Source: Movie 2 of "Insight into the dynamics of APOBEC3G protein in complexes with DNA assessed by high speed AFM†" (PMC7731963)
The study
The authors use time-lapse high-speed atomic force microscopy to film single complexes of A3G, a two-domain protein that binds single-stranded DNA (ssDNA) and restricts HIV, on DNA substrates of different design.

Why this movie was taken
It shows A3G with the shorter substrate, a 25 nt ssDNA tail joined to a 260 bp double-stranded DNA tag that marks complexes. Purified protein and DNA (4:1) were incubated at 37 °C, placed on APS-treated mica, rinsed with buffer and scanned without drying. No cells and no fluorescent labels are used; the colour scale is the AFM signal, presumably height (brighter is higher). Thin strands with a bright spot at the end fit a DNA tag with bound A3G. Single panel, 200 nm scan, 398 ms per frame, about 23 s if all frames are consecutive. Scale bar 50 nm. The frames shown do not mark which complex was analysed.

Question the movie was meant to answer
What shape does A3G have on a short ssDNA tail, and does it change over time?

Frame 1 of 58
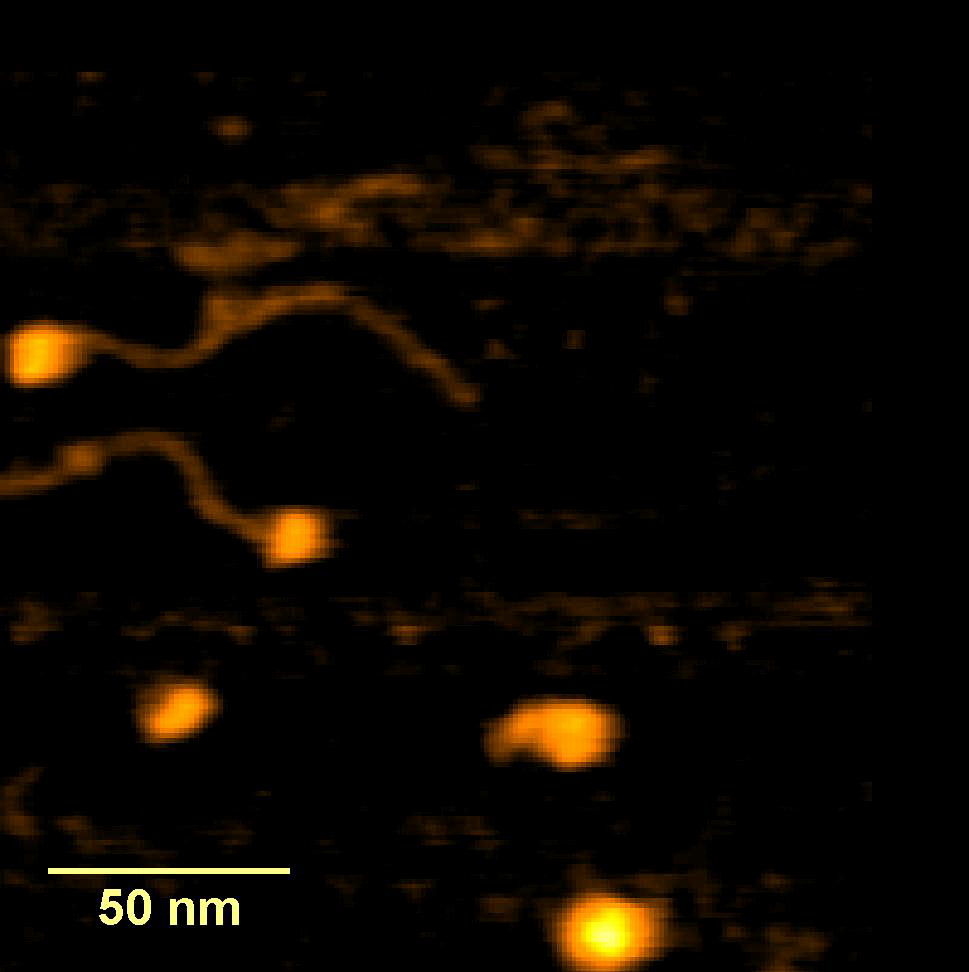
A3G restricts HIV by binding single-stranded viral DNA, deaminating its cytosines and obstructing reverse transcription. Other work assigns catalysis to its C-terminal domain and much of the nucleic-acid grip to its N-terminal domain [PMC6946564], the two being joined by a short linker. Here the protein can hold a 25 nt ssDNA tail, while the 260 bp duplex acts as a stiff handle that shows where the tail should be. The movie probes whether the two domains stay packed together on this short tail or shift apart.

At the start, two DNA tags each carry a compact particle at one end, as expected for A3G on the tail rather than on the duplex. The upper tag runs roughly 90–95 nm, close to the 88 nm expected for 260 bp; the lower one leaves the scan area, so its far end is unseen. Both end-bound proteins look like single globules with no resolved domains, though tip broadening could merge two close lobes. Each duplex also carries a small low knob, the upper one about 40 nm from its protein; these are much lower than the end particles and unidentified.

Three particles lack a visible tag and are probably free A3G: one compact, one elongated with a side lobe, perhaps separated domains or a dimer, and one taller, possibly an oligomer. One frame cannot show dynamics.

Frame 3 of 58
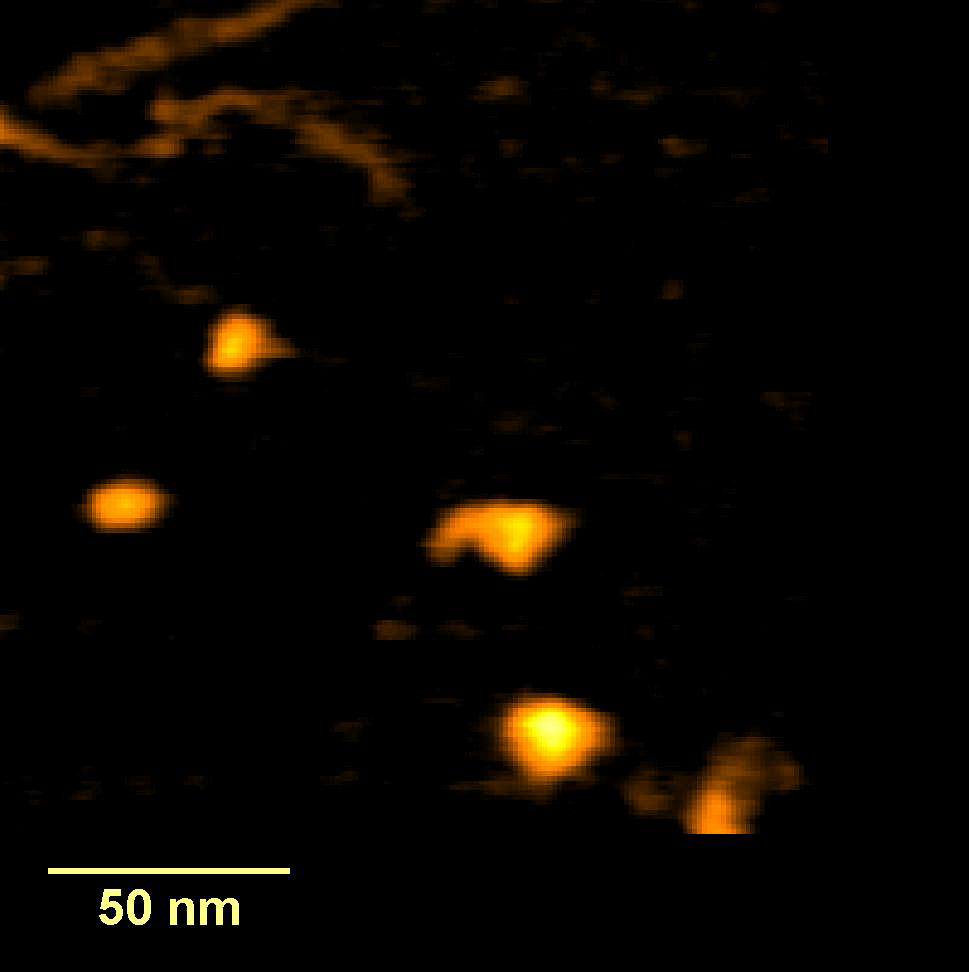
The A3G on the lower tag stays fixed to the surface while its duplex loosens or fluctuates: by frame 3 only faint, broken patches trace the DNA's former path. The scan window has shifted, but this protein keeps its spacing to the neighbouring particles, so the missing strand is not A3G moving away. The duplex probably lifts or wriggles too fast for the tip to track; breakage or protein release cannot be excluded from one frame.

This A3G was a plain globule in frame 1, lengthened slightly in frame 2, and now has a small point facing away from the tag. That could be a domain shifting outward, free ssDNA or a tip effect, so it must persist to count. The upper tag's A3G has probably just left the view.

The untagged particle keeps its side lobe throughout, making it a stable shape, and its 25–30 nm length favours a dimer. Another duplex is resolved above the upper tag; in frame 1 that region was smeared, perhaps because this DNA was mobile.

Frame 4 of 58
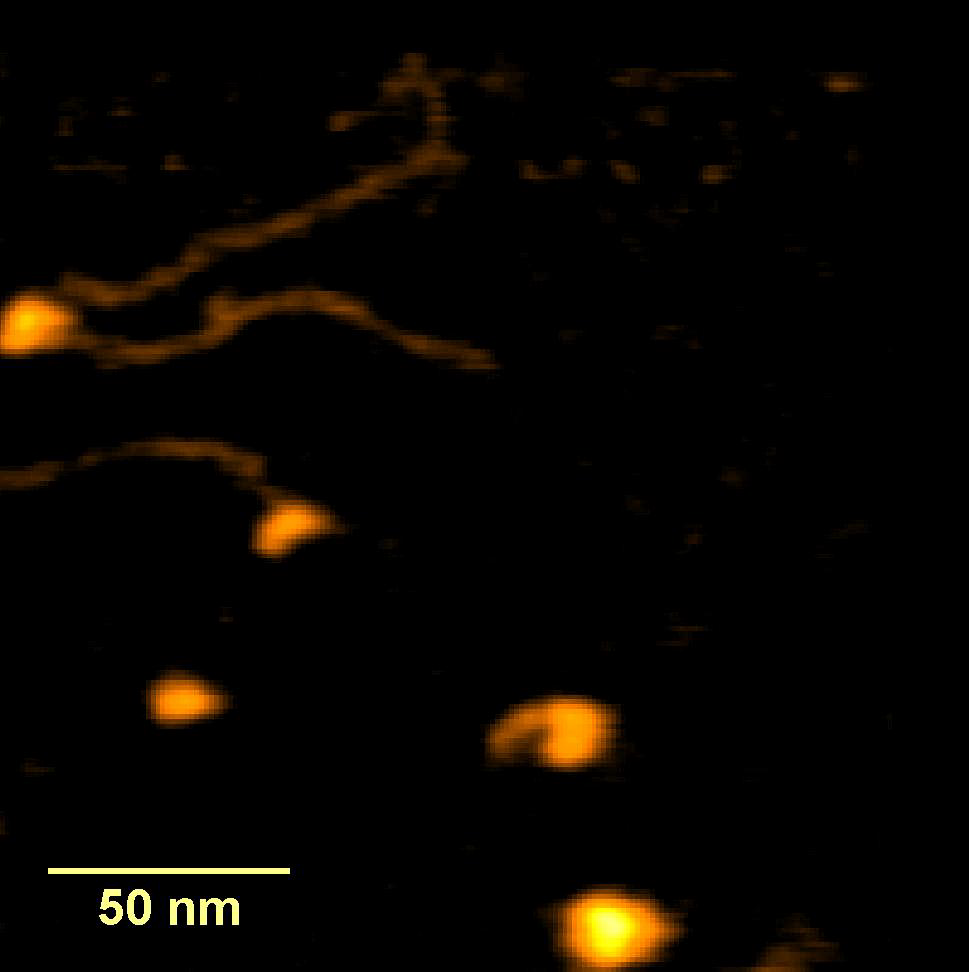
The A3G on the lower tag has kept hold of its DNA: its duplex is tracked again as a nearly continuous strand ending at the protein. This makes breakage or release unlikely as the cause of the earlier gap. More probably, the strand was loosely adsorbed or poorly tracked, then settled back onto the mica.

This A3G now looks elongated, about 17 nm long and slightly bent, but two lobes are still not resolved. Its outward point should not be read as a displaced domain, because the free compact particle and the tall one now taper the same way, which suggests a tip or scan effect. The side-lobed particle has become more hook-like, its arm curving below the main body; a flexible domain or second subunit could do this.

With the upper tag's A3G back in view, the neighbouring duplex also ends close beside it. One protein assembly may hold two tails, though chance contact is equally possible.

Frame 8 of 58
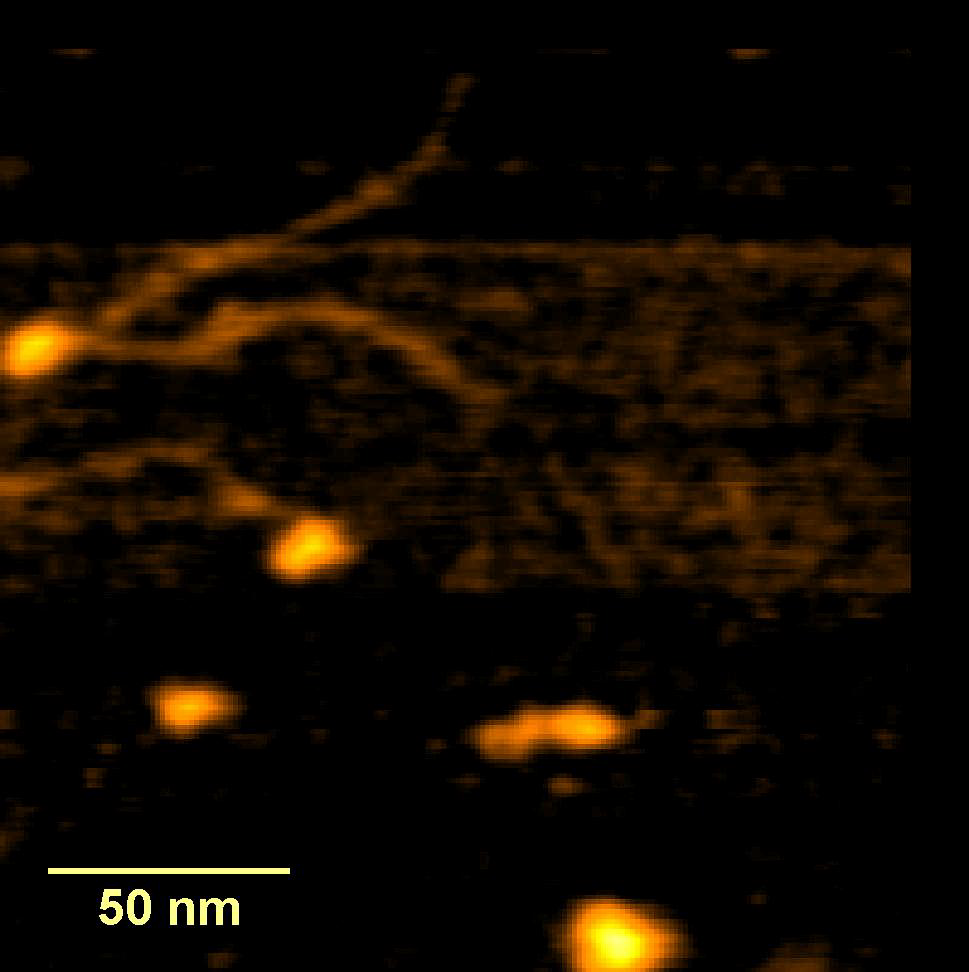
The A3G on the lower tag keeps its grip and its largely compact form: it changes between slightly elongated and rounded, and never splits into two lobes or leaves the duplex end. It looks broader at frame 8, but the raised background there probably accounts for part of that. These shape changes reverse between neighbouring frames, so they are no evidence of domain separation on the 25 nt tail.

The untagged particle does rearrange. Its hooked arm opens by frame 5, and from frame 6 it remains extended as two joined lobes, roughly 13–15 nm apart and 33 nm end to end at frame 8. A flexible link between subunits or domains probably swung open; the length still fits a dimer, though broadening by the tip leaves a stretched monomer possible. At frames 7–8 a small separate spot lies just beside this particle, about 13 nm from its midline, and could be a loose fragment of protein or DNA.

The neighbouring duplex separates from the upper A3G at frames 6–7, then lies near it again, while the upper tag stays attached. This weakens my idea that one assembly holds two tails and favours chance contact, although the raised background at frames 7–8 obscures thin DNA, and an unseen ssDNA tail could span the smaller gap.

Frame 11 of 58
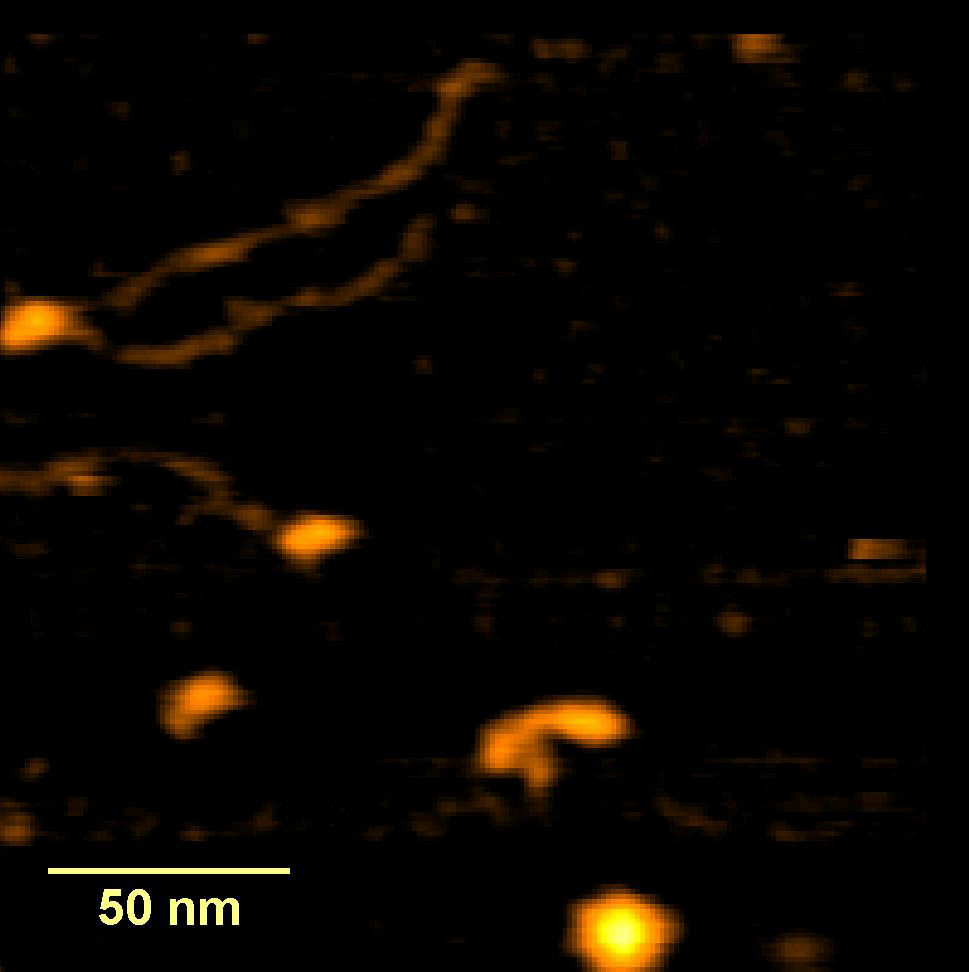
The A3G on the upper tag stays put while its duplex is mobile. Between frames 10 and 11 the free half of the DNA swings nearly 30 nm, from bending toward the lower complex to lying alongside the neighbouring duplex, while the stretch between the protein and the small knob midway along the DNA hardly shifts. The DNA's outer half is therefore only weakly held by the mica. Thermal motion is the likely driver, though the scanning tip could also push it. The swing neither frees the protein nor opens it. The neighbouring duplex shows a clear gap from this A3G at frame 10, again favouring chance contact.

The lower A3G remains one compact, slightly elongated globule on its tag.

The untagged particle gains a short third arm, present from frame 9 through 11, while its main body bends into an arch. The arm starts close to where the small separate spot lay at frames 7–8, so a captured fragment is a likely source; three lobes therefore do not by themselves show a dimer, and an arm of the particle swinging out remains possible. The compact free particle looks bent only at frame 11, so that shape needs to persist.

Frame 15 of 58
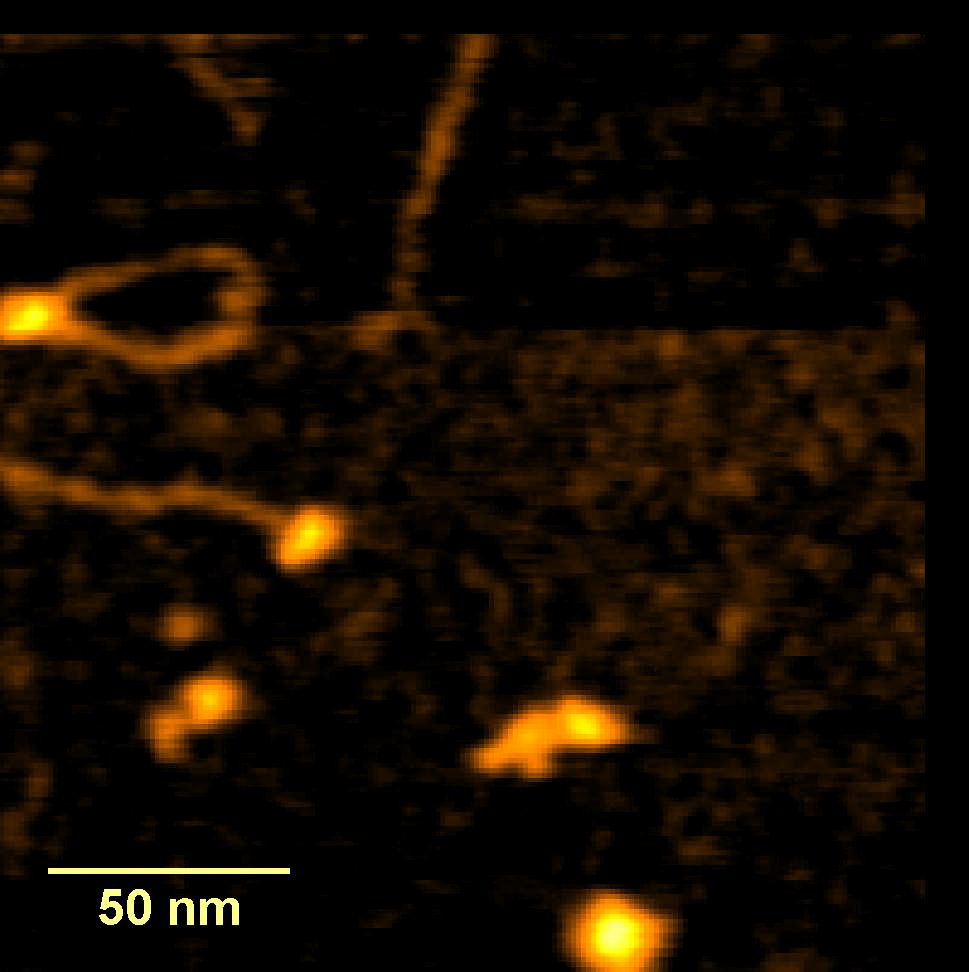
The A3G on the upper tag now closes its DNA into a loop: between frames 13 and 14 the duplex's free half folds back to meet the protein, and the loop is still there at frame 15. Its contour, roughly 90–100 nm, fits one 260 bp tag. The sharp turn lies at the small low knob that has marked this duplex since the first frame, so a fragment there may pin or kink the DNA. Bending so short a duplex this sharply is costly, so the protein probably captures the far end, though adhesion to mica could also hold it. In the same step the neighbouring duplex swings away, its near end now 70 nm or more from this A3G, which strongly supports chance contact.

The compact free particle was indeed bent at frame 11: from frame 12 it stays as a large and a smaller lobe, about 10 nm apart. Its total signal stays close to that of the tail-bound A3G after the split, which fits one body opening better than a second protein joining. Monomeric A3G is described in other AFM work as shifting between dumbbell and globular forms [PMC6298963]; a small bound fragment is still possible.

The lower A3G only reorients, remaining one globule while its duplex straightens. The three-armed particle flattens its arch but keeps its short arm.

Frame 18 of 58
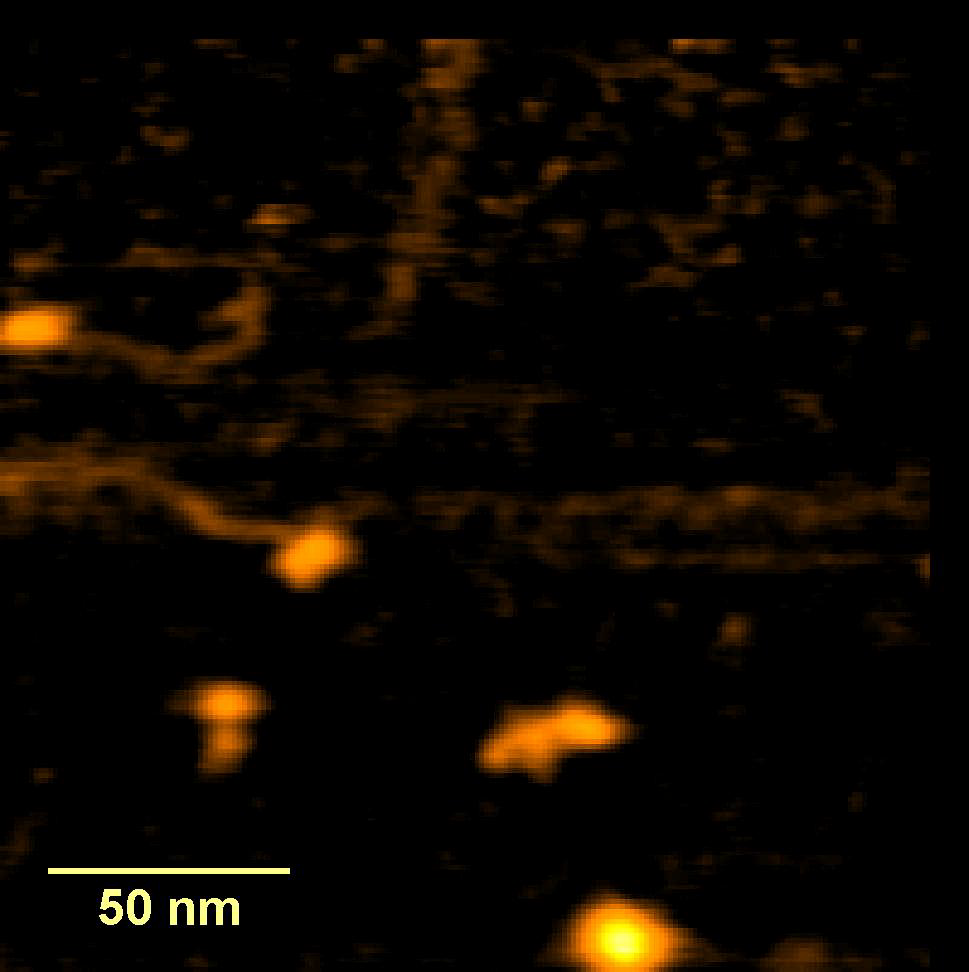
The upper A3G keeps its DNA looped through frame 17, so the fold lasts at least four frames, or about 1.2 s, which fits a real hold on the duplex by protein or mica. At frame 18 the returning arm is largely missing while the other arm and far bend stay put. Release of the captured end is possible, but the neighbouring duplex blurs in the same scan, so poor tracking is equally likely.

The lower A3G stays one globule, mildly elongated. At frame 16 a short gap parts it from its duplex, yet they meet again at frame 17, so the complex probably held through the unseen ssDNA tail. By frame 18 the duplex has bent near the protein.

The free two-lobed particle swings its smaller lobe beneath the larger one by frame 16, and a neck separates them at frame 18, about 8–9 nm apart. That supports a flexible link, though a bound fragment remains possible. The three-armed particle keeps its overall form.

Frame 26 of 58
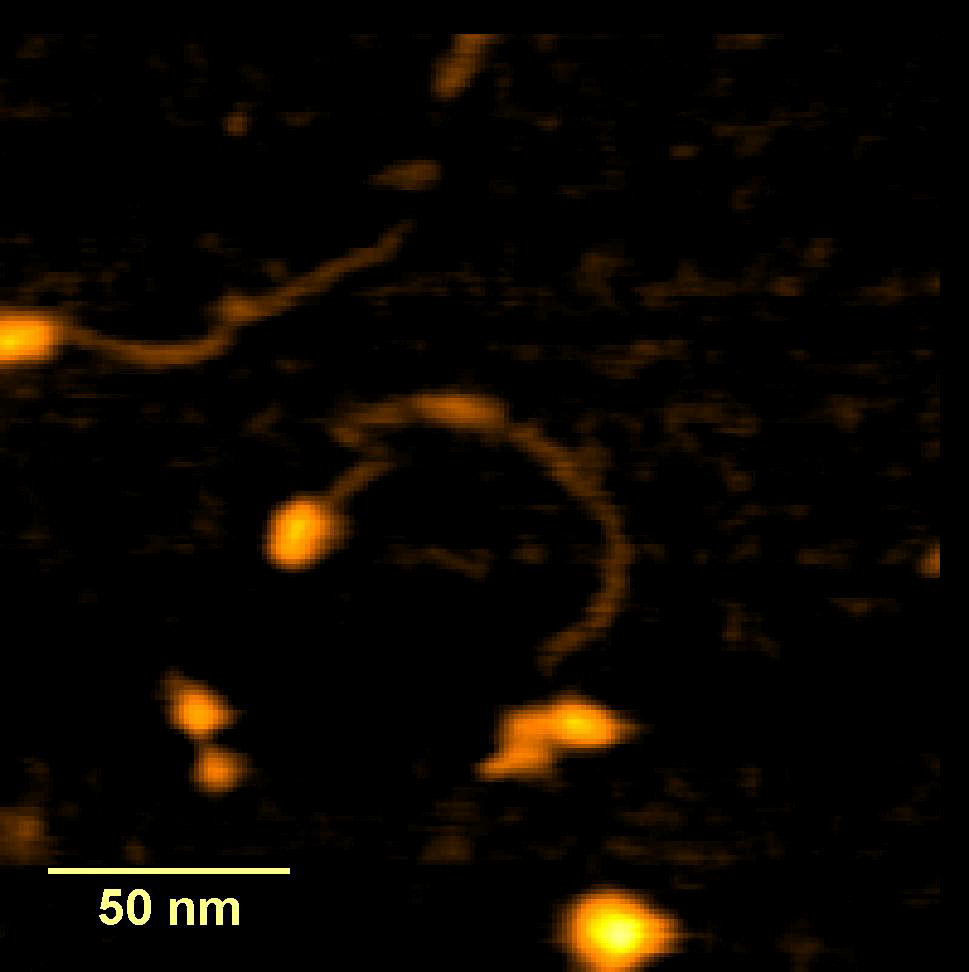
The lower A3G works as a pivot. Between frames 18 and 19 (about 0.4 s) its duplex swings from one side of the protein to nearly the opposite side, while the protein stays put. Exchange for another DNA seems less likely, because the smearing at frame 18 suggests the strand was already moving. The flexible ssDNA tail probably acts as the hinge. The arc then persists to frame 26, about 107 nm long, its free end resting within about 10 nm of the three-armed particle in every scan and meeting it at frame 20. A weak hold there is possible, as is adhesion to mica. The fading near the A3G at frame 25 and the offset strand at 26 are probably local DNA motion during scanning. Through all this the A3G remains one reorienting globule, so duplex motion does not visibly split its domains.

The upper A3G's loop is open by frame 19 and stays open, which favours true release over the tracking loss I left possible at frame 18. At frames 19–20 its freed end meets the near end of the neighbouring duplex, but they part by frame 21, so the contact was not lasting.

The free two-lobed particle draws together around frames 21–22, then reopens to about 13 nm by frame 26. That reversibility supports a flexible tether, though the spacing is wide for one monomer's domains.

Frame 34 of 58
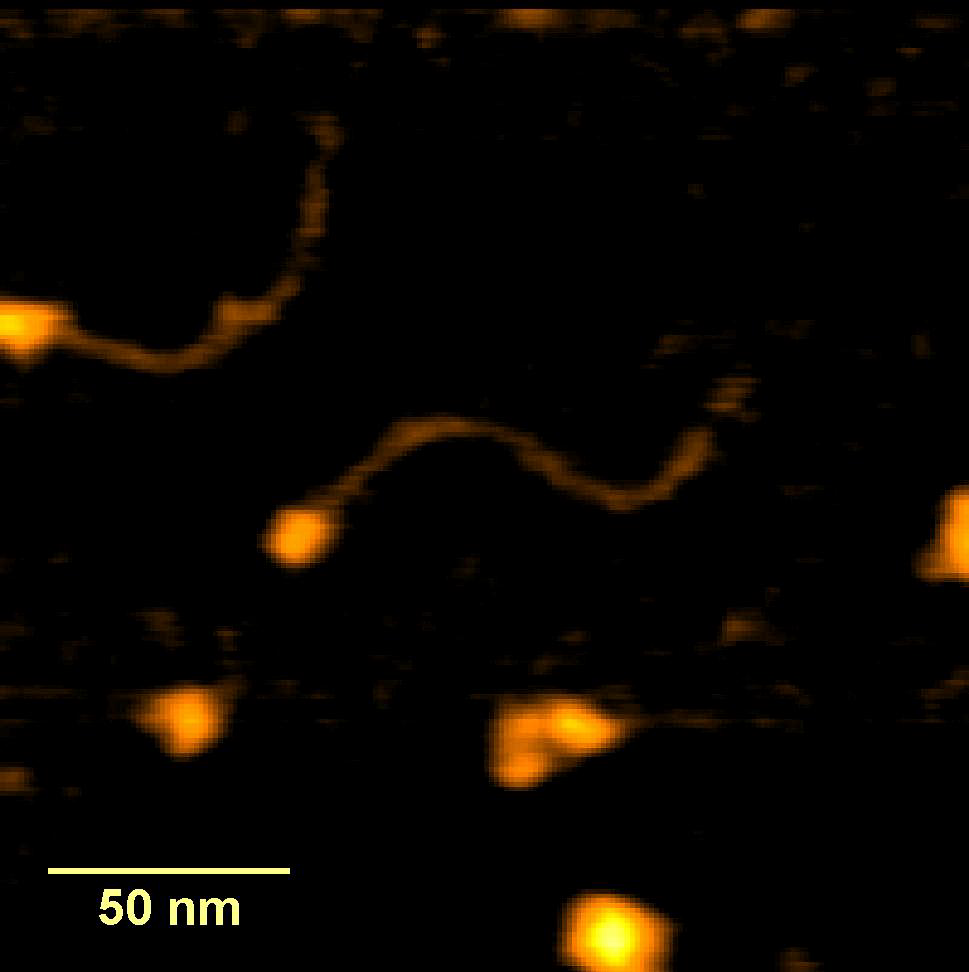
The lower A3G keeps its grip and stays one globule while its DNA swings away from the three-armed particle. At frame 27 the duplex's free end still sits about 6 nm from that particle. At frame 28 most of the strand already lies in a new path, its end about 50 nm away, while fragments of the old path remain in the rest of the scan; the swing was probably caught in mid-scan, within about 0.4 s. The strand then keeps an S-shaped path through frame 34. The end had rested by the particle for nine scans, about 3.5 s, so the contact was more than passing, yet loose enough to part at once. The sharp bend near the A3G relaxes over the same steps, which fits movement about a flexible ssDNA hinge. The protein looks elongated through frame 31 and rounder at 33–34, within its earlier range, so its domains show no resolvable separation.

The free two-lobed particle closes. Its lobes come together at frame 27, remain distinguishable at 29, and form a single body from frame 30 onward, sometimes with a small point. Its total signal remains close to that of the lower A3G whether split or single, so its lobes probably packed together rather than one being lost; reopening would be the test.

The three-armed particle stretches at frame 29, then folds into a two-lobed hook from frame 30, its third arm no longer resolved. The upper A3G's loop stays open.

